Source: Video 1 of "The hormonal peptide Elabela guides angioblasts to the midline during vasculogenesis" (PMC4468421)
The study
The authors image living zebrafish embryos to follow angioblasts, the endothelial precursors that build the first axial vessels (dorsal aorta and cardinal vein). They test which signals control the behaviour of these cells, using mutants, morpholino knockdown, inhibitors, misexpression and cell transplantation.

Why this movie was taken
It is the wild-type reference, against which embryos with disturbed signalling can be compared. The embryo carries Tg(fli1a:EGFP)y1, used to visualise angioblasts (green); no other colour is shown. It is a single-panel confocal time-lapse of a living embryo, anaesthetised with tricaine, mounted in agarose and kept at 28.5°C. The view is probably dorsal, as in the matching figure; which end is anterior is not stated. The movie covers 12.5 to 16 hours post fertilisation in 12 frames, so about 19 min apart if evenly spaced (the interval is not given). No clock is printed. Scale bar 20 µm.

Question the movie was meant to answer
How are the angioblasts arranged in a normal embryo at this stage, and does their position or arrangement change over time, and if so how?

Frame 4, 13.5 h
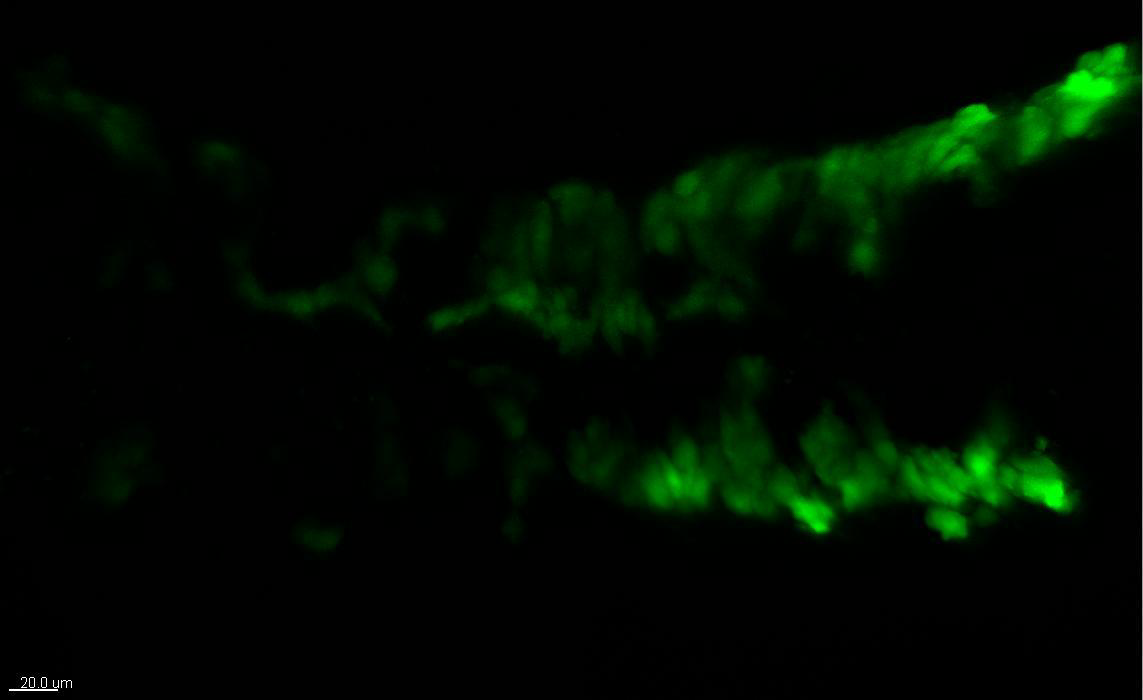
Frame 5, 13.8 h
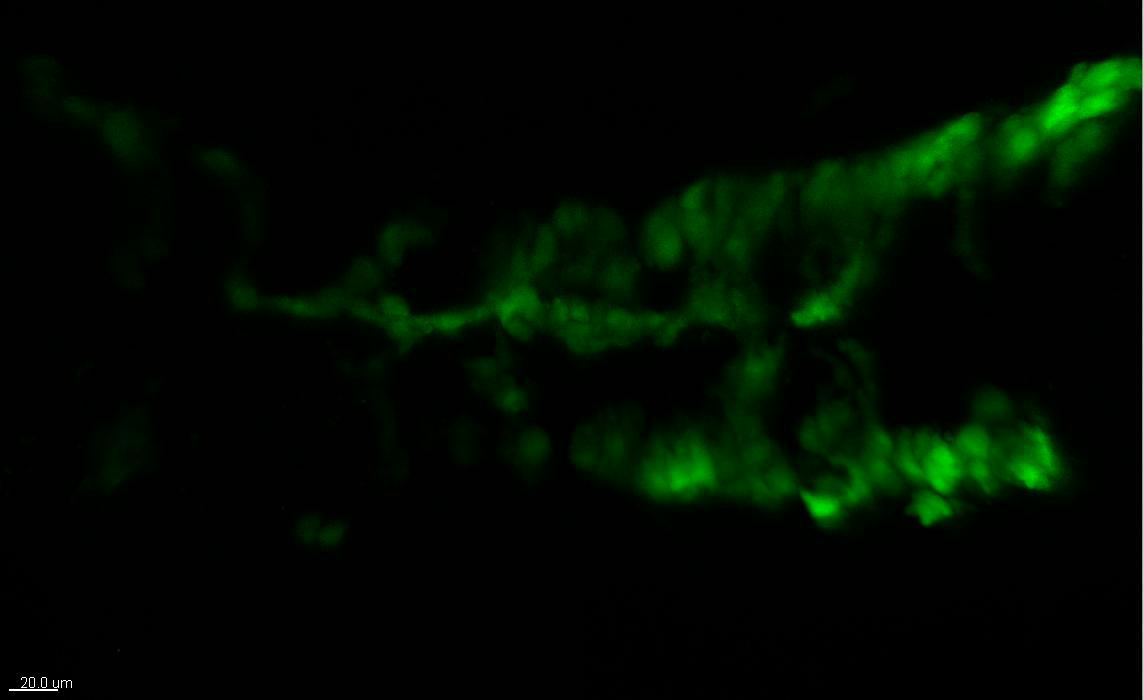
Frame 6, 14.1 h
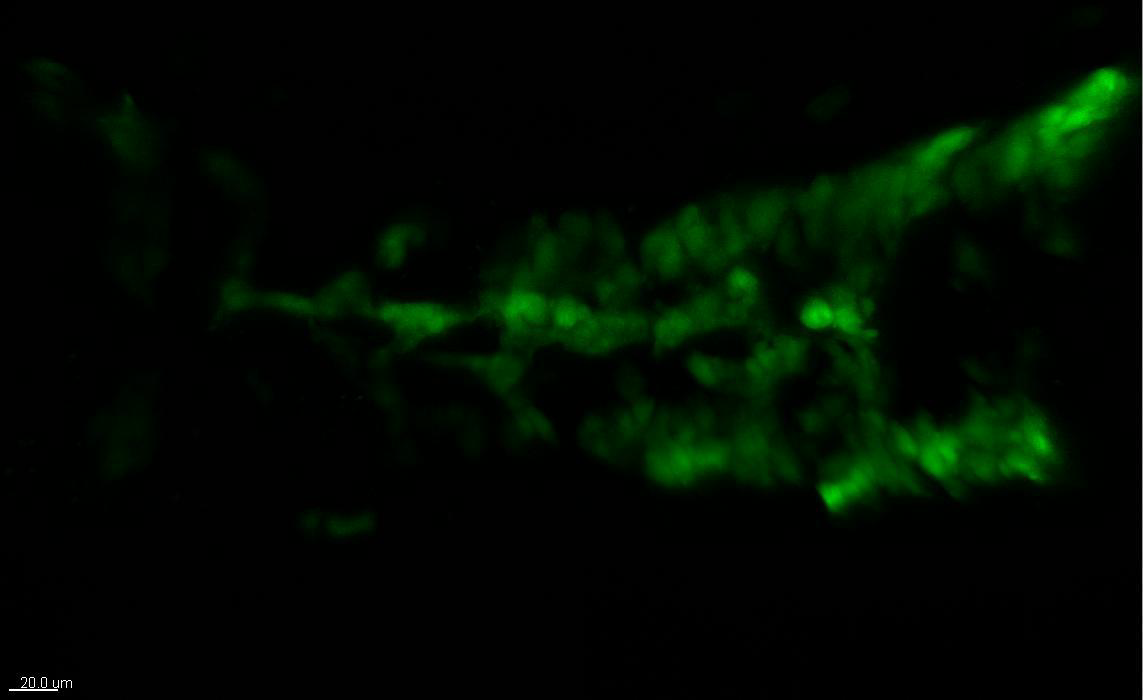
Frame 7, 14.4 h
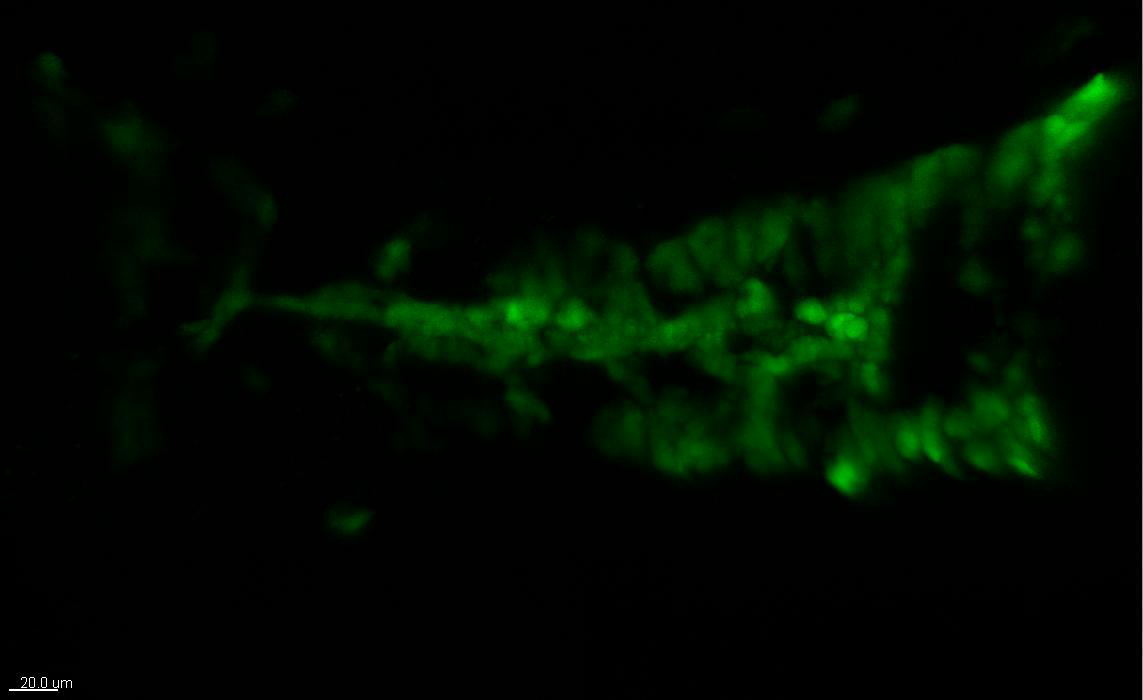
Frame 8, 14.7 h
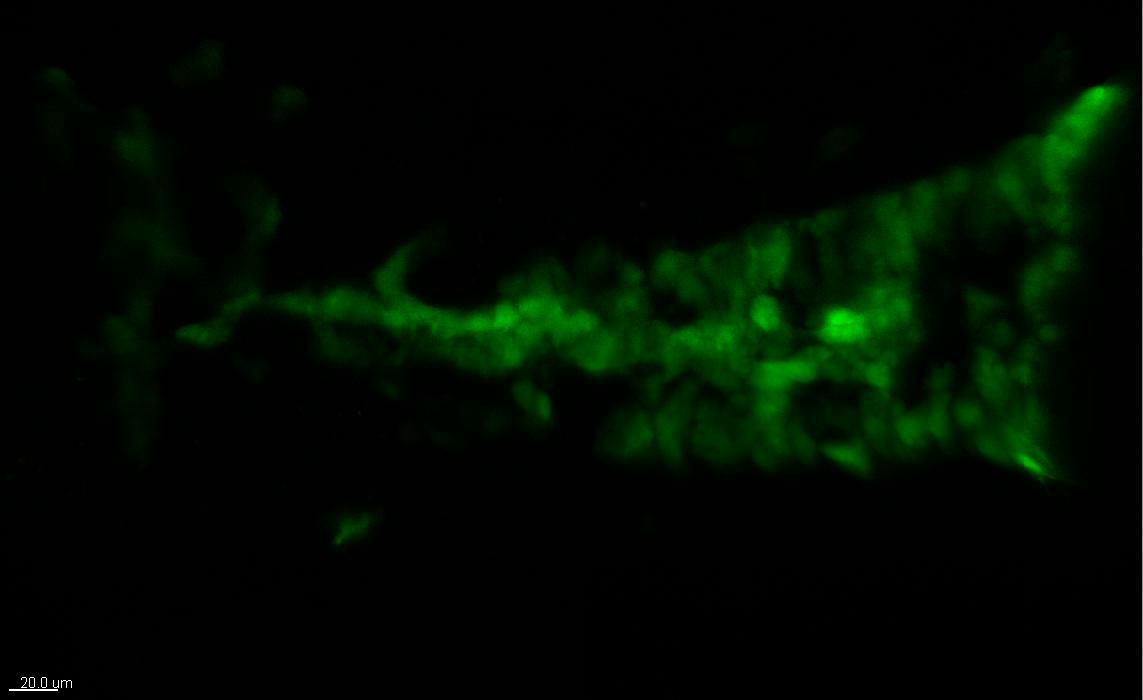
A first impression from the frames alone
The turn along the axis appears polarised: most arriving cells point toward the sparse, earlier-assembled end. Seen: at 13.5 h the middle group's slim process, at 13.8 h the bend of the fast leader, at 14.1 h two cells from the opposite side, and at 14.4-14.7 h the strand's exploring tip all extend toward the sparse end. Few comparably long processes point the other way, although some cluster tips do spread in both directions. The notes describe axial turning but not a shared direction. Inference: cells may read a polarised axial cue, or earlier arrivals may attract later ones. If so, the cord would join up by each new arrival reaching back to the segment before it. There are few events in one embryo, and the anterior end is not stated.

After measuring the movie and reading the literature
Arriving vessel cells may first reach headward
In two normal zebrafish embryos, 9 of 13 hand-scored cells arriving where the aorta forms first reached toward the probable head end, but automatic counts that did not choose cells by eye found no clear lean, so a shared direction is not established.

The claim needs a count of all arrivals that does not depend on choosing them by eye. The version that could be run came out against it: when every cord edge facing a gap is followed to the next frame, advance toward the two ends is balanced in this movie. An all-tips count is balanced in both embryos, and a strict thin-process count leans left here but not in the second embryo. These tests are blunt, with crowded clumps, merging cords and poor recall. A blind, finer-timed score, a cavity or endoderm marker and ablation are not available.

What is seen is narrower. The aorta starts as two lateral cords whose angioblasts travel to the midline. At first contact, 5 of 7 hand-scored cells in this movie reach toward the sparse end, among them the first strand (about 43 um) and the fast leader (about 26 um); one spreads both ways and one reaches right. In the second wild-type embryo 4 of 6 do so. Together that is 9 of 13, scored without blinding. The sparse end is probably the head end: the paper's scheme puts the head on the left and less mature tissue lies on the right.

The turn does not predict later movement. The leader's foot became two bright round bodies and the brightest spot then moved the other way. The free tip of the first strand also reaches headward, which attraction to its later neighbours would not explain. The knockdown is no control, because nothing reaches its midline. Passive flow is unlikely as far as it can be measured: early on the notochord usually drifts rightward faster than the paraxial tissue, which should tilt feet right. Endoderm is unlabelled.

Cause is untested. I think no established polarity is the likeliest reading. If the lean is real, the ordinary explanation is that cells arrive in anterior-to-posterior order, so open space and earlier cells both lie headward. PMC8863375 shows that the space under the notochord opens in that order before angioblasts enter; the passages read do not describe the direction of each cell's first process, and that is all that would be new.

The source paper's text and all main figures, with both Figure 1 supplements, report medial guidance and plot nothing about axial direction; the Figure 2 supplements were read by legend only. This is a weak lead worth one blind, mosaic membrane-labelled movie at 1-2 min intervals, not a finding.

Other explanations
(1) A modest first-contact bias because permissive midline space and assembled cells lie on the anterior side of each new arrival; about 35%. For: 9 of 13 feet; PMC8863375 shows the ventral midline cavity opens anterior to posterior before angioblasts enter. Against: a check balanced; no cavity marker, so the cause is untested; the strand's free tip also reaches left although its later neighbours lie to its right.
(2) A polarised axial cue or attraction to earlier arrivals, the reader's idea; about 13%. For: same lean. Against: same negative tests; order of arrival and axial position are confounded; the free strand tip does not fit attraction to midline neighbours simply, although faint cells lie further left. Needs ablation and labelled cues, not available here.
(3) Passive tilt by tissue flow; about 7%. In the nuclear movie the notochord drifts right 44-70 px/frame (f2-f8), in most early intervals faster than paraxial nuclei (mostly 24-60), so drag by it should tilt feet right. Lateral skin correlations were weak (0.16-0.28). The upper foot's left tip stayed near x330-350 over f3-f5 while the notochord moved about 88 px right. In Video 1 the lower cord's left end moved only about 30 px over f3-f8 (read by eye). Shear against unlabelled endoderm is not excluded.
That left is anterior is inferred from the Fig. 1A scheme and less mature-looking tissue on the right of the nuclear movie.

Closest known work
PMC8863375 (opened, passages) is the nearest: angioblasts reach the midline in anterior-to-posterior progression, following somite maturation and progressive opening of a ventral midline cavity. Same: cells, stage, axial order. Left as new: only the possible headward direction of each cell's first process, which the passages read do not describe. PMC4468421 (source, opened): medial guidance by Elabela; no axial direction. PMC11441982 (opened, passages): angioblast homing in akt mutants; no axial polarity found. PMC10495111, PMC3045372 and PMC2939056 appeared in searches only.

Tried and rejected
Skeleton end-branch count: no bias, dominated by ends inside clumps. Strict thin-process count with mirror control: direction reverses properly, recall poor, left-leaning in main only. Unselected cord-edge advance: balanced in main, unreliable in the second embryo because cords merge and drift correction is approximate; no planted-bias control was run on it. Nuclear flow in checks hit search limits; a check used. Knockdown: lateral processes face both ways, no midline arrivals. Blind scoring, finer time steps, a cavity or endoderm marker and ablation could not be run.

